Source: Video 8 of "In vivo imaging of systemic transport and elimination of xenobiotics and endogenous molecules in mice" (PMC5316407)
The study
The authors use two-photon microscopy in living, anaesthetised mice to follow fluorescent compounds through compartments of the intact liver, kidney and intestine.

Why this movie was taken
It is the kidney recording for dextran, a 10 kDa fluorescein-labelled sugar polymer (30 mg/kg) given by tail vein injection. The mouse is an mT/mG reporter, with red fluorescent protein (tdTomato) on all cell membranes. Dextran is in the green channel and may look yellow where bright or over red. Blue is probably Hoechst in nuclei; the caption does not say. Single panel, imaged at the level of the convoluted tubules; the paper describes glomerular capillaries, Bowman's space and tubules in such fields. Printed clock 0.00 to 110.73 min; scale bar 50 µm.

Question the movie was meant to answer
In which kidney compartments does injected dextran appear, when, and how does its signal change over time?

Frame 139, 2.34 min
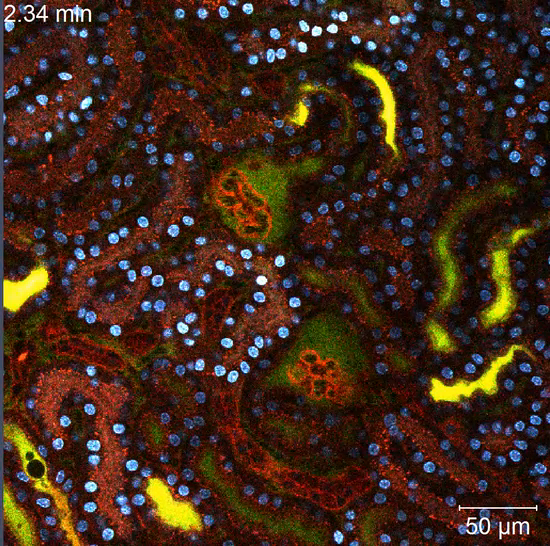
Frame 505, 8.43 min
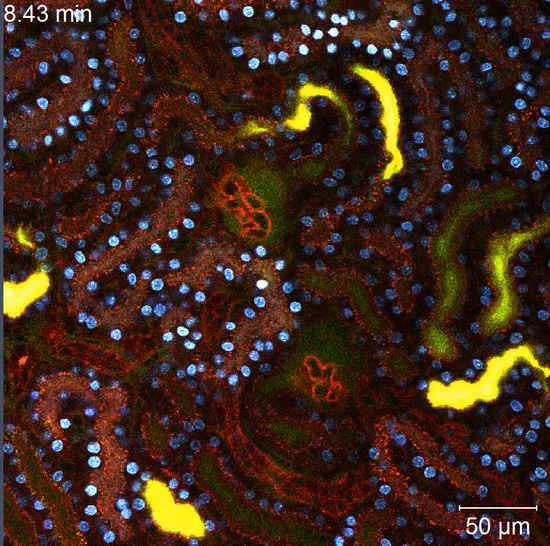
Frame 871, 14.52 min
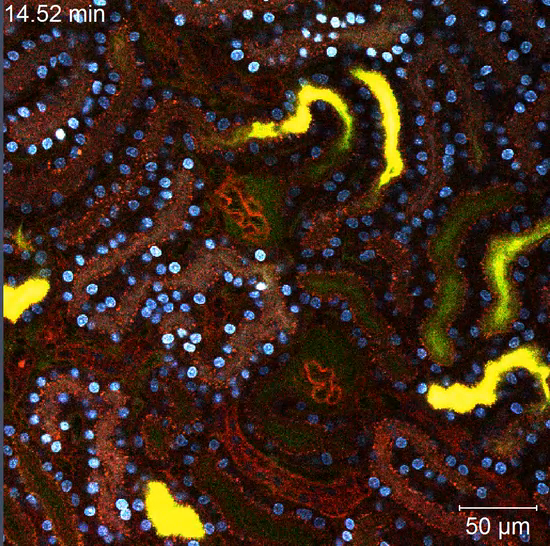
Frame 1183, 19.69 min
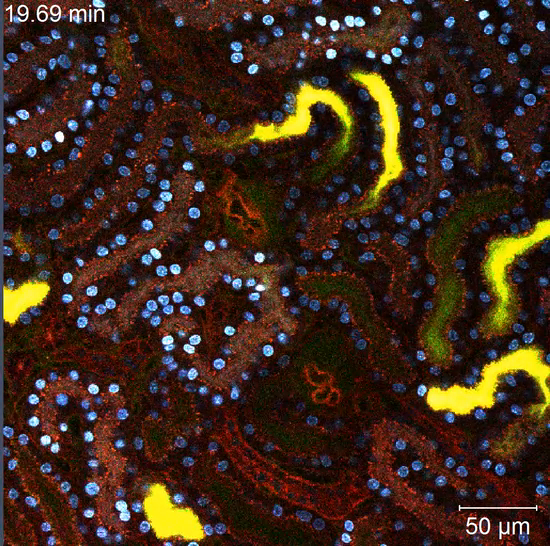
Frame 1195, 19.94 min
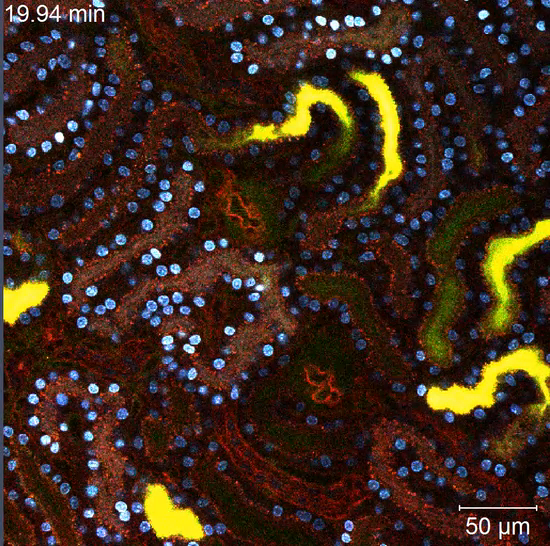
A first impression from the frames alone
Neighbouring lumens diverge, and the concentrated zone spreads back toward the end that filled first. Seen: the fainter lumen's upper arm declines with Bowman's space. Its neighbour rises to saturation from its upper part after about 10-12 min, and saturation reaches its lower, first-filled end by about 48 min. The difference survives several depth shifts. Known: water reabsorption around a poorly reabsorbed polymer raises its concentration, and slower flow allows more water removal per unit volume. Inference: flow in the neighbour may be slowing, stopping or held back from downstream while filtrate supply falls. A concentrated zone advancing against the filling direction is hard to explain by delivery of richer filtrate. It could reveal loss of flow in single nephrons that a bulk clearance measurement would average out. The link between the two lumens is out of plane and is not proven.

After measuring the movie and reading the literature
Tracer builds up again in one kidney tubule
In one tubule of one mouse kidney, an injected sugar tracer faded and then became concentrated again, starting downstream and later involving parts further upstream, a pattern that a simple model reproduces only when outflow nearly stops while water is still being removed; neither flow nor blockage was measured.

After dextran injection in a mouse kidney, one lumen (L) faded with its filtrate while its neighbour (N) became concentrated again. The question was whether this shows flow failing in a single nephron.

The divergence is real. Dextran reached L's top, L's lower end, N's lower end and N's bend in unbroken order (0.59 to 1.36 min), so the two are probably one tubule, though the join is out of plane. After the first bolus, N's bend brightened between 10 and 19 min and its middle by 24 min. L's lower end, upstream of both, fell from 190 to 92 and rose again to 155 by 65 min. Bowman's space fell throughout. Unclipped blue bleed-through confirms a gradient in N, 75 at the bend and 10 at the lower end at 60 min.

Some of the first description does not hold firmly. The rise at N's lower end occurs almost wholly when the focus was reset, so its date is unreliable. The rise at L's lower end is not a refocus step, but slow focus drift cannot be excluded and it never regains its first peak.

Nor is it general. Of six saturating lumens in the movie, only N dipped and re-brightened from its last-filled part. Three of six showed more late tracer in later-filled parts and three showed less. In Video 10, the one tubule measured re-brightened in step along its length and cleared. The CLF movies showed nothing similar by eye.

I first favoured an open tubule with very slow flow. A simple model tested that and went against it: open flow gave no second rise in four of four runs, nor did a complete stop in two of two. A nearly closed outlet with continued inflow and water removal did, although L's lower end rose again in only one of two such runs. The speeds were chosen by hand, so this shows what is possible, not what happened. My estimate of residual flow from the gradient is withdrawn because L's gradient is as well described by a straight line. The first reader's idea of flow held back downstream is therefore the leading account, at about 0.45. Blockage, water removal and later flow were not measured.

The source paper reports distal retention and single-spot curves. Obstructed single nephrons have been imaged during infection. What remains is one uninfected tubule in one animal with an ordered re-concentration: a new case of a known kind.

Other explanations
1) Open tubule, very slow flow, water removal. For: slow early front in N. Against: no second rise in 4 of 4 model runs. My residual-flow estimate of 3-5 µm/s is withdrawn: L's gradient is as well fitted by a straight line as by an exponential at all 3 times, and L's e-fold length was 15-19 µm early, 52 at 24-30 min and 33-38 later, so it did not simply steepen. About 0.10.

2) Complete standstill. For: retention, widening. Against: 2 of 2 runs lose the pool. N blue fits an exponential better at 45-72 min, only marginally at 85-95. About 0.05.

3) Focus or partial volume. For: N's lower end moves at refocuses; lumens widen. Against: rises at N's bend and L's lower end between refocuses, independent blue rise. Slow focus drift is not excluded. About 0.15 as the whole cause.

4) L and N unrelated or different segments, with ordinary distal retention and independent changes. For: no visible join. Against: gapless arrival order. About 0.20.

5) pH effect on fluorescein, or other. Not tested. About 0.05.

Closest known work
Nearest: PMC3044688 (matching passages opened): intravital dextran shows bacterially obstructed nephrons with lowered then absent filtration beside filtering neighbours. Same: single-nephron flow failure in one field. Differs: infection, records about 80 s. Left as new: ordered re-concentration along one lumen over an hour in an uninfected kidney.

PMC5316407 (source; passages, Figs 2, 5, 6, 7 opened): retention and re-rises at single spots.

PMC8988037 (passages opened): water removal concentrates filtered 10 kDa dextran in distal and collecting segments.

PMC9192459 (passages opened): single-nephron flow about 7.45 nl/min in mice; negligible reabsorption effect over the short stretch measured, which does not favour strong local water removal.

PMC8050301 (passages opened): blocked lumens after severe ischaemia.

PMC8210690: opened, keyword search found nothing; title and abstract only.

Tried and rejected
Open slow flow as lead explanation: rejected by checks. Residual flow from e-fold length: withdrawn (a check shape test). Box percentiles for L's lower end are inflated by widening; replaced by lumen-centre signal. Green as concentration in N: clipped. Red: clips at 254. Fixed regions drift out late. Automatic L width failed; L's widening is by eye. Early N-blue fits are noise. First Video 10 speed fit had false onsets; redone in a check (about 60 µm/s). A check crashed. The first reader's refutation test, first-filled end rising first, holds for the early bolus (N lower end 224 at 1.5 min) but not for the second rise.

